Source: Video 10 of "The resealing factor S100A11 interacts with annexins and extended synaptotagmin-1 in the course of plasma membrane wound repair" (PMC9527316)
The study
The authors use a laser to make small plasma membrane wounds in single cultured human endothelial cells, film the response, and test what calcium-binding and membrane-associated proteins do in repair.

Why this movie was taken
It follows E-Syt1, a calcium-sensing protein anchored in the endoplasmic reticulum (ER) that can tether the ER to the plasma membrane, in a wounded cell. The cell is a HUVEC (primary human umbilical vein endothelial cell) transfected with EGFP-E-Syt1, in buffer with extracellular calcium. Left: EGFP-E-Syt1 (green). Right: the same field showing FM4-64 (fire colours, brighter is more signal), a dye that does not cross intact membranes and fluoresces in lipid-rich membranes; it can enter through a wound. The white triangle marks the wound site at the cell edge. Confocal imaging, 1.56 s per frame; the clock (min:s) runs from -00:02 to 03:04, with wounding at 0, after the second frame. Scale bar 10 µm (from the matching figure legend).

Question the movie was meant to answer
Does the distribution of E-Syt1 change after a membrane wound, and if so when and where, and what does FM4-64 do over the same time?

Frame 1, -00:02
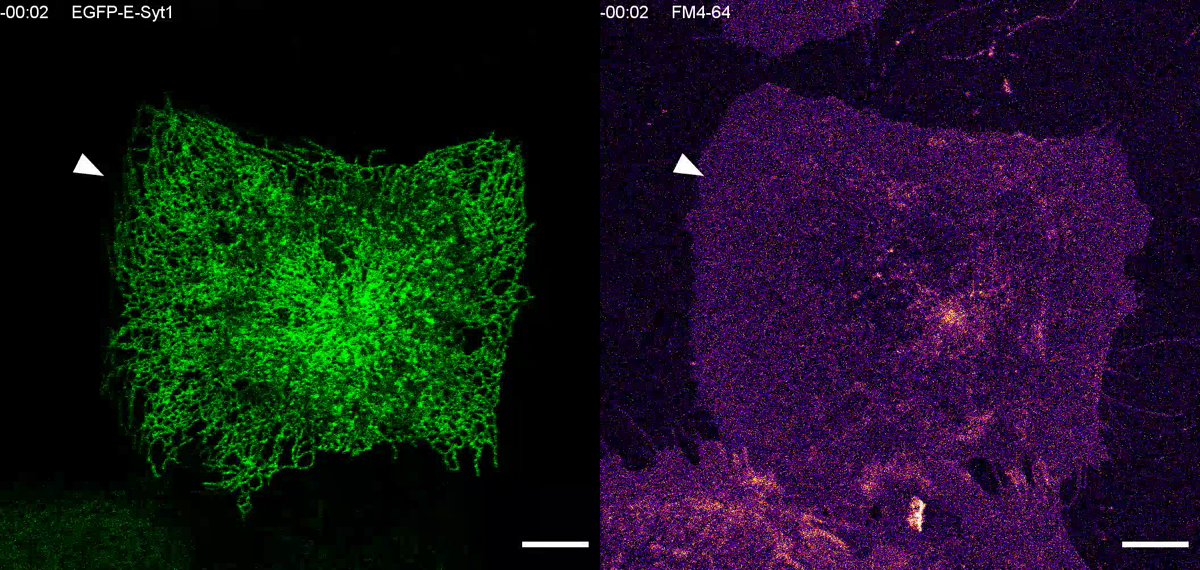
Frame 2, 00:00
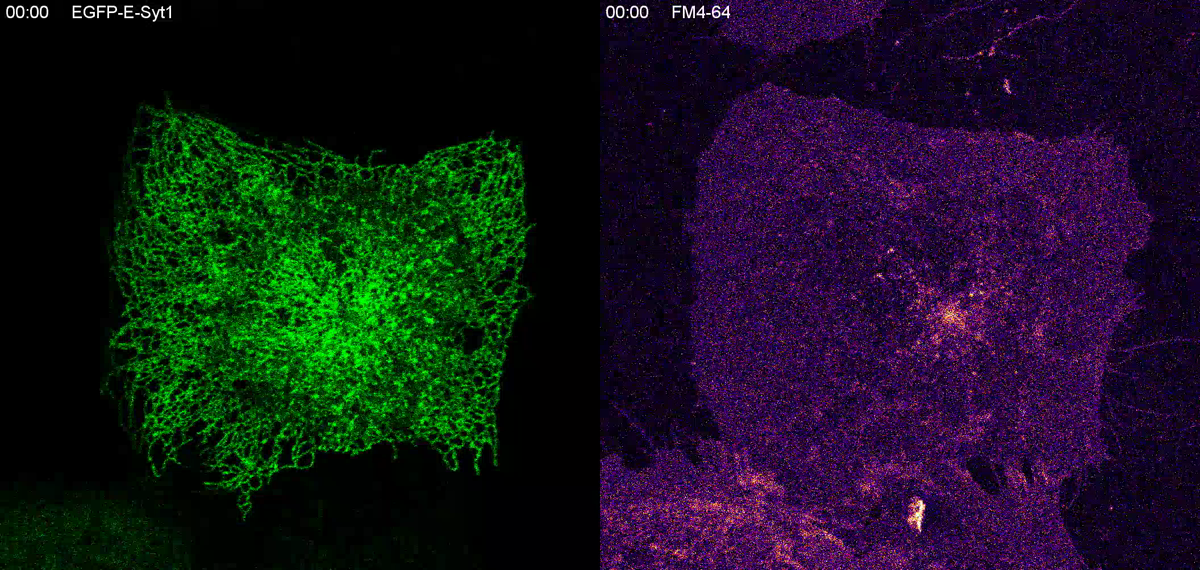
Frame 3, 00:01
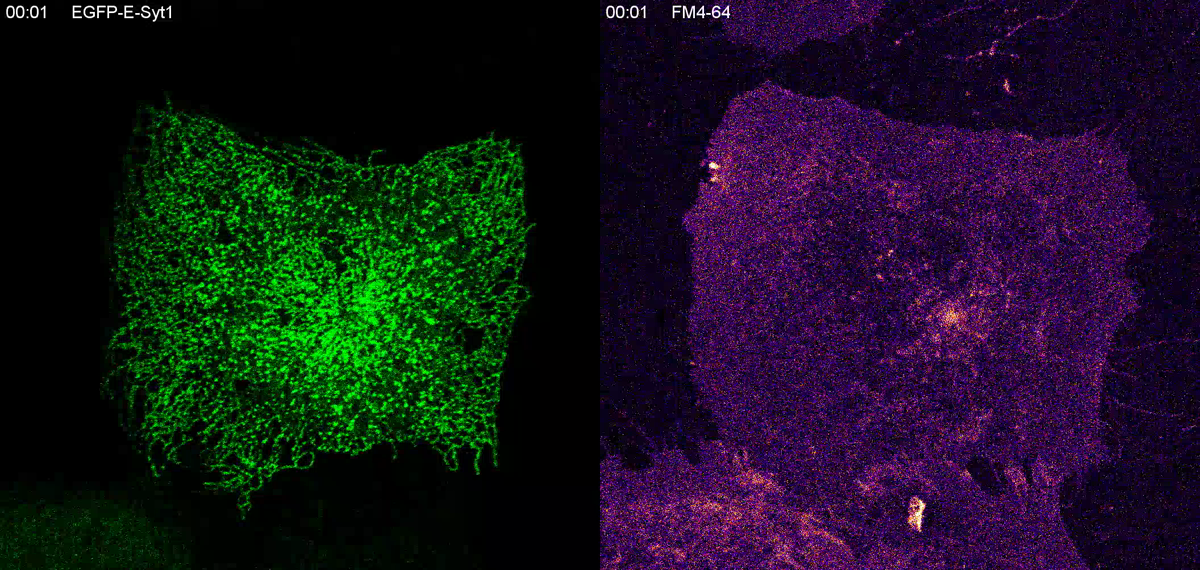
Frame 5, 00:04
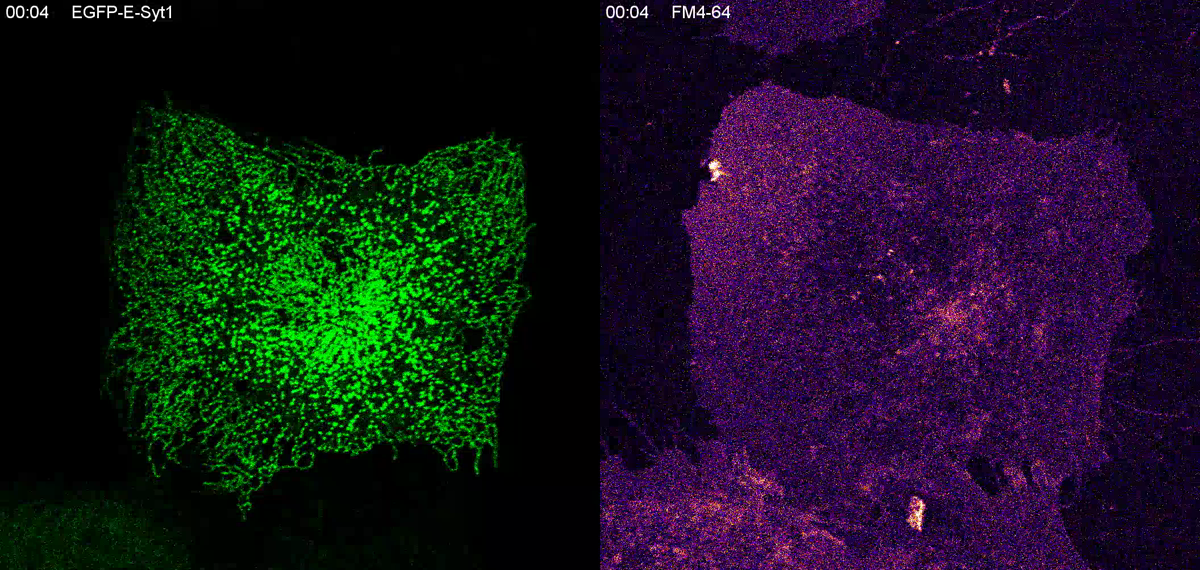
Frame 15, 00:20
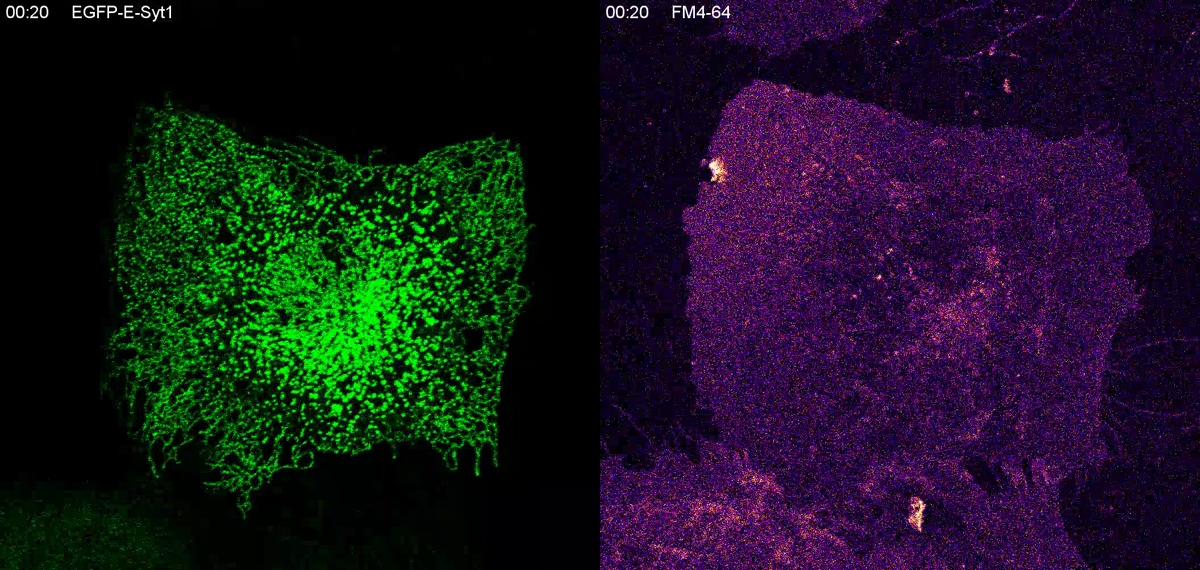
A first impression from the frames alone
Apparently isolated E-Syt1 puncta keep growing and the dimmed wounded side refills, hinting that the ER is still connected. From 00:01 to about 00:14 the central puncta become larger and brighter while the links between them fade. Over the same period the wounded side regains much of the brightness lost at wounding, although it still looks punctate. Inference: sealed ER vesicles could not gain E-Syt1 unless they fused or swelled, so thin connections below detection may persist, with E-Syt1 or membrane draining from tubules into varicosities or contact sites. This is indirect evidence against full fragmentation, which the notes left unresolved. Swelling, puncta merging or focus drift could produce the same growth.

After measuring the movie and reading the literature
ER tether protein pools into spots, then disperses
In two wounded cells, a calcium-sensing ER protein gathers within seconds into fixed spots and then spreads back along many of the same paths, which suits an ER network that stayed in place, although the movies cannot prove that it stayed connected.

The deciding tests, FRAP or a luminal marker at the peak, cannot be run on these movies, so ER continuity remains untested.

What is seen in 2 of 2 cells: within seconds of wounding, E-Syt1 leaves its reticular pattern for static puncta, and the network returns within about 30-40 s.

The first reader said puncta keep growing while links fade and the wounded side refills. Growth is real but small: 7% from frame 4 to 12 in Video 10, against none in late controls, and only 2-3% in Video 11. Merging and saturation do not explain it in Video 10. Most gain and nearly all link loss occur in the first two or three frames; afterwards the surround stops darkening, which counts against draining from nearby tubules as the source of late growth. Refill is mistimed: about 12% of the loss is back at 0:14 and 60% at 0:24, during dispersal. In Video 11 the ring nearest the wound does not refill, and the central rise is absent.

The argument that growth needs fusion, swelling or hidden connections is therefore weak. Each movie is one optical plane. Elsewhere E-Syt1 puncta brighten 27% on calcium entry through axial movement in TIRF (PMC6408583); confocal imaging would need larger movement into the section, which is untested.

A stronger clue is whether links return where they were. They do in both cells, beyond what peak frames show: partial correlation 0.42 against 0.13-0.28 in ten late windows of Video 10, and 0.40 against 0.06-0.20 in five of Video 11. A richer control for the peak image leaves 0.40 and 0.36, against at most 0.13 and 0.08. This favours tubules emptied of label over random fragmentation, but not over breakage and refusion in place. On Video 10's wounded side the effect is small (0.20; late maximum 0.22), and texture returns poorly, so real rearrangement there is likely.

The source paper explains the puncta as ER-plasma membrane contacts. Its stills agree: ΔC2C makes no puncta, while ΔTM, lacking the ER anchor, does, which fission cannot explain. It measures neither growth nor continuity. Its EGTA still shows coarse clumps at 60.84 s, so another route to clumping exists. Reversible ER fission is known in neurons, with the same doubt about thin links (PMC2668765).

Verdict: a modest, mostly expected observation. Preserved paths are supported in two cells away from the wound; connection is not shown.

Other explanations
1. Reversible ER fission, or beads on a string (about 0.2 as main cause; may coexist, most plausibly on the wounded side). For: published calcium-related ER fission in neurons with thin links not excluded (PMC2668765); coarse clumps in the EGTA cell by 60.84 s (1 cell); weak link memory on the wounded side. Against: return in place elsewhere in 2 of 2 cells; ΔTM puncta. In-place refusion would fit the memory result, so not excluded.
2. Focus or cell-shape change (about 0.1 as sole cause; may shape regional brightness). For: in V10 the edge dims while the centre brightens. Against: contrast rises in both cells while xy drift is tiny in V10 and links dim as spots gain. Axial movement is untested.
3. Puncta merging. Against: counts 1774 (f4) and 1706 (f12); same growth without neighbour loss. V11 not split this way.
4. Saturation, noise or tracking bias. Saturation caps growth; late controls give none in either cell. V11 has no saturation. Rejected.
5. Refill by flow through a connected ER. Untested; no moving front was tracked, puncta are static, and V11's nearest ring does not refill.

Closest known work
NEAREST: PMC9527316 (opened; source). Same two cells, puncta and contact-site explanation. Left as new: in 2 of 2 cells, links return in place beyond what the peak shows; growth after 3 s is only 2-7%; refill follows rather than accompanies growth in V10.
PMC2668765 (passages read): rapid reversible ER fission in neurons, FRAP tested, beads-on-a-string not excluded. Same continuity question; differs in cell type, luminal marker, trigger and minutes scale.
PMC6408583 (passages read): Ca2+ entry raises E-Syt1 puncta intensity 27 ± 6%, explained by about 12 nm axial movement in TIRF without apparent aggregation. Same protein and brightening; HEK293, store-operated entry, no wound.
PMC6628656 (passages read): atlastin disruption fragments ER and slows cargo; different trigger.
PMC8090859 (passages read): ER takes up Ca2+ after membrane injury; no E-Syt1 puncta in what was read.
Giordano 2013 seen only as cited by the source.

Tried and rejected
Rejected: visible merging and saturation as cause of growth, lateral drift. Tested and not supported: local draining as the source of growth after f4; exact in-plane conservation. Texture correlation alone could not separate fission from depletion. My first link-memory test used one cell and two late windows; I repeated it with 10 and 5 late windows, a richer control for the peak image, four regions and the second cell. It held overall, but was weak on the wounded side. A first worry, that noise in the peak frame inflates the partial correlation, is reduced but not removed by averaging three peak frames.

